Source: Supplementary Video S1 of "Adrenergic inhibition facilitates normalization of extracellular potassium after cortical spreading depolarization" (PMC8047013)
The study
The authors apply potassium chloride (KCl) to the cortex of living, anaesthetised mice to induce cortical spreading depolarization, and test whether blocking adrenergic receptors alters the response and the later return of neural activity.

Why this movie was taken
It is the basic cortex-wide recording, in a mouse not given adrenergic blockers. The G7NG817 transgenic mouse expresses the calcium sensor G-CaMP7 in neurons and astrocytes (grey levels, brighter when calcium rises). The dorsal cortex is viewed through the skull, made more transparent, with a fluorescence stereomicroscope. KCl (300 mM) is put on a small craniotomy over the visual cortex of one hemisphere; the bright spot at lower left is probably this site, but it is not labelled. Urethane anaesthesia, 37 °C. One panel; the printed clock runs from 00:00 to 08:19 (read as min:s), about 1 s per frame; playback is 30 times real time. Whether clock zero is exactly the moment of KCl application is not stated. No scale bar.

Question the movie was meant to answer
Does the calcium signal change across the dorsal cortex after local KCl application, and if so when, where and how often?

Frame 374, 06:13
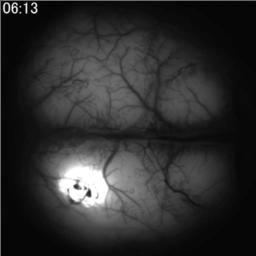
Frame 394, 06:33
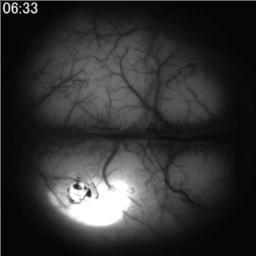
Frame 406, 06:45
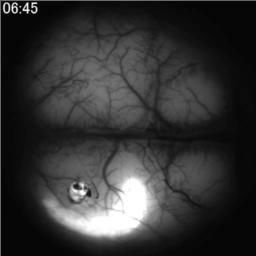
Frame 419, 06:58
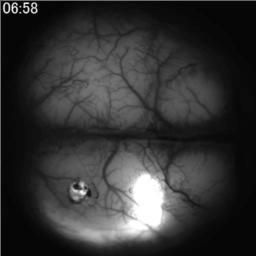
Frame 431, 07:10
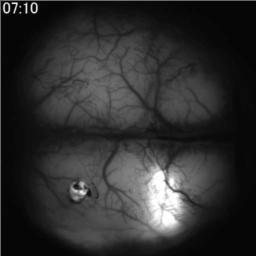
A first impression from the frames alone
The second wave bypasses posteromedial cortex and travels as a broken front with a free medial end. Seen: the first wave filled this region up to the sinus (01:53). The second wave saturates a medial cap at the rim (06:10-06:13), then loses it (by 06:33), and continues as a lateral crescent and then a short band whose medial end lies well short of the midline (06:45-06:58). The same tissue in the same animal therefore conducts once and fails a few minutes later. Established knowledge: excitable media with uneven recovery can break a front. Inference: recovery after the first wave is patchy, slower or with stronger potassium clearance medially.

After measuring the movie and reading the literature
Second brain wave skips tissue beside the midline
In one mouse, the first potassium-triggered wave of cell activation filled the visible cortex of one hemisphere, but the second, about five minutes later, failed to enter a strip beside the midline and passed it as a broken front with a free end.

The observation is real, in one second wave in one mouse. The first wave invaded nearly all of the visible treated hemisphere. The second left out a strip beside the midline, from behind the craniotomy forward almost to the anterior large vessel (98% versus 76% of analysed tissue; gap present in 19 of 19 columns at five thresholds). It ran forward with a free medial end and reached the midline side only near the anterior vessels.

The strip did brighten by 30-56%, so I asked whether a weak wave had crossed it. It had not. In the middle of the strip brightness rose earlier near the midline than in the tissue the wave was crossing, as scattered light would; where the wave truly reached the midline side, the same measure showed a 26-frame outward delay. Invaded tissue usually dims after a wave; 2,409 of 2,438 strip pixels did not. That marker is imperfect: most of the medial cap beside the hole did not dim either, so part of this cap may be glow and the true edge may lie further from the midline. I therefore withdraw my earlier point that the medial advance visibly slowed.

The cause is untested: no potassium, voltage or varied interval is available. The reader's explanation, uneven recovery, is plausible. The second wave was slower, as in partly recovered tissue, and began at the medial rim, so medial tissue was challenged early. In 11-12 of 19 columns the strip was challenged no later after the first wave than lateral cortex that conducted, so timing may suffice. In 7-8 columns it refused at longer intervals, by only 1-14 s in the usable ones. Tissue near the hole conducted at still shorter intervals, perhaps helped by KCl. Harder-to-excite medial cortex and the weakness of a free wave end cannot be separated. Slow fluorescence recovery was not seen (0.88 versus 0.87), nor a longer first wave medially. A small aborted event at the rim is not the cause: its main footprint was wholly re-invaded, with no overlap.

The source paper does not report this in the text read or in Figs 1-4 and S1-S3. The phenomenon is known: PMC3882242 models a second wave bypassing a slowly recovering zone and cites experiments showing bypasses; PMC7393358 attributes heterogeneous repeat waves in mice to shifting ignition and slowly recovering areas, though it found no correlation with interval. What is left is a clear, timed example in a mouse calcium movie. Paired stimuli at varied intervals in several mice would settle the cause.

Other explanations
1. Dim, delayed wave across the strip: rejected by timing with a positive control and by no second dimming in 2,409 of 2,438 px. ~3%.
2. One uniform refractory period plus a shifted start: fits 11-12 of 19 columns, fails 7-8 by small margins. With rival 3 it may suffice. ~40% in that combination.
3. Free-end (curvature) failure: a free end in weakly excitable tissue does not spread sideways. Fits the middle of the strip; untested, not separable from regional susceptibility with one wave.
4. Stronger medial potassium clearance or slow patchy recovery (reader's idea): untested. Fluorescence gives no support: baseline before wave 2 was 0.88 of the start in skipped and 0.87 in invaded tissue; wave 1 was shorter at the border (44-52 vs 53-62 frames). Fluorescence recovery is not excitability. ~15% for clearance.
5. Refractoriness left by the small aborted rim event (frames ~258-288): its >50% footprint (506 px) was all re-invaded, 0 px overlap with the strip; at >15% 24 px overlap. Rejected.
6. Vein as barrier: the gap lies on both sides of the vessel at x~110-120 and the wave crosses it laterally. ~5%.

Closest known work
Nearest, PMC3882242 (Li 2014; opened, passages read): model in which the first wave crosses everything and the second bypasses a slow-recovery zone; it says experiments (James 1999, Chen 2006 among its references) saw successive waves bypass parts of cortex. Same: phenomenon and refractory explanation. Differs: simulation with an imposed zone.
PMC7393358 (opened, passages and Discussion): repeat KCl waves in mice propagate heterogeneously; proposes ignition shifting to the burr-hole edge and slowly recovering areas diverting the wave. Differs: blood flow, first waves left out, no midline bypass in the passages read. It found no correlation between interval and angular variance, which speaks against interval as the sole cause.
PMC7262908 (opened, passages): G-CaMP7 second-wave speed; no bypass in the passages read.
PMC2659426, PMC3717144: search summaries only, free-ended wave segments in theory.
Not opened: James 1999 (unavailable), Chen 2006, Kaufmann 2017.
Left as new: the location and per-pixel timing of one bypass in a mouse calcium movie.

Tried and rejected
Dim propagating wave. Saturation, repeated frames. Aborted rim event. Patchy baseline recovery. Longer first wave medially. My own earlier claims corrected by a check: refusal at 312-343 s (now 301-322 s at x=120-150; the top values came from the late anterior re-entry), and slowing of the medial advance (threshold crossing of glow, not seen in half-rise). A straight-line challenge estimate, 285-302 s, lets an already dead front supply the challenge; dropped. Searches for Kaufmann 2017 and Chen 2006 full texts failed.

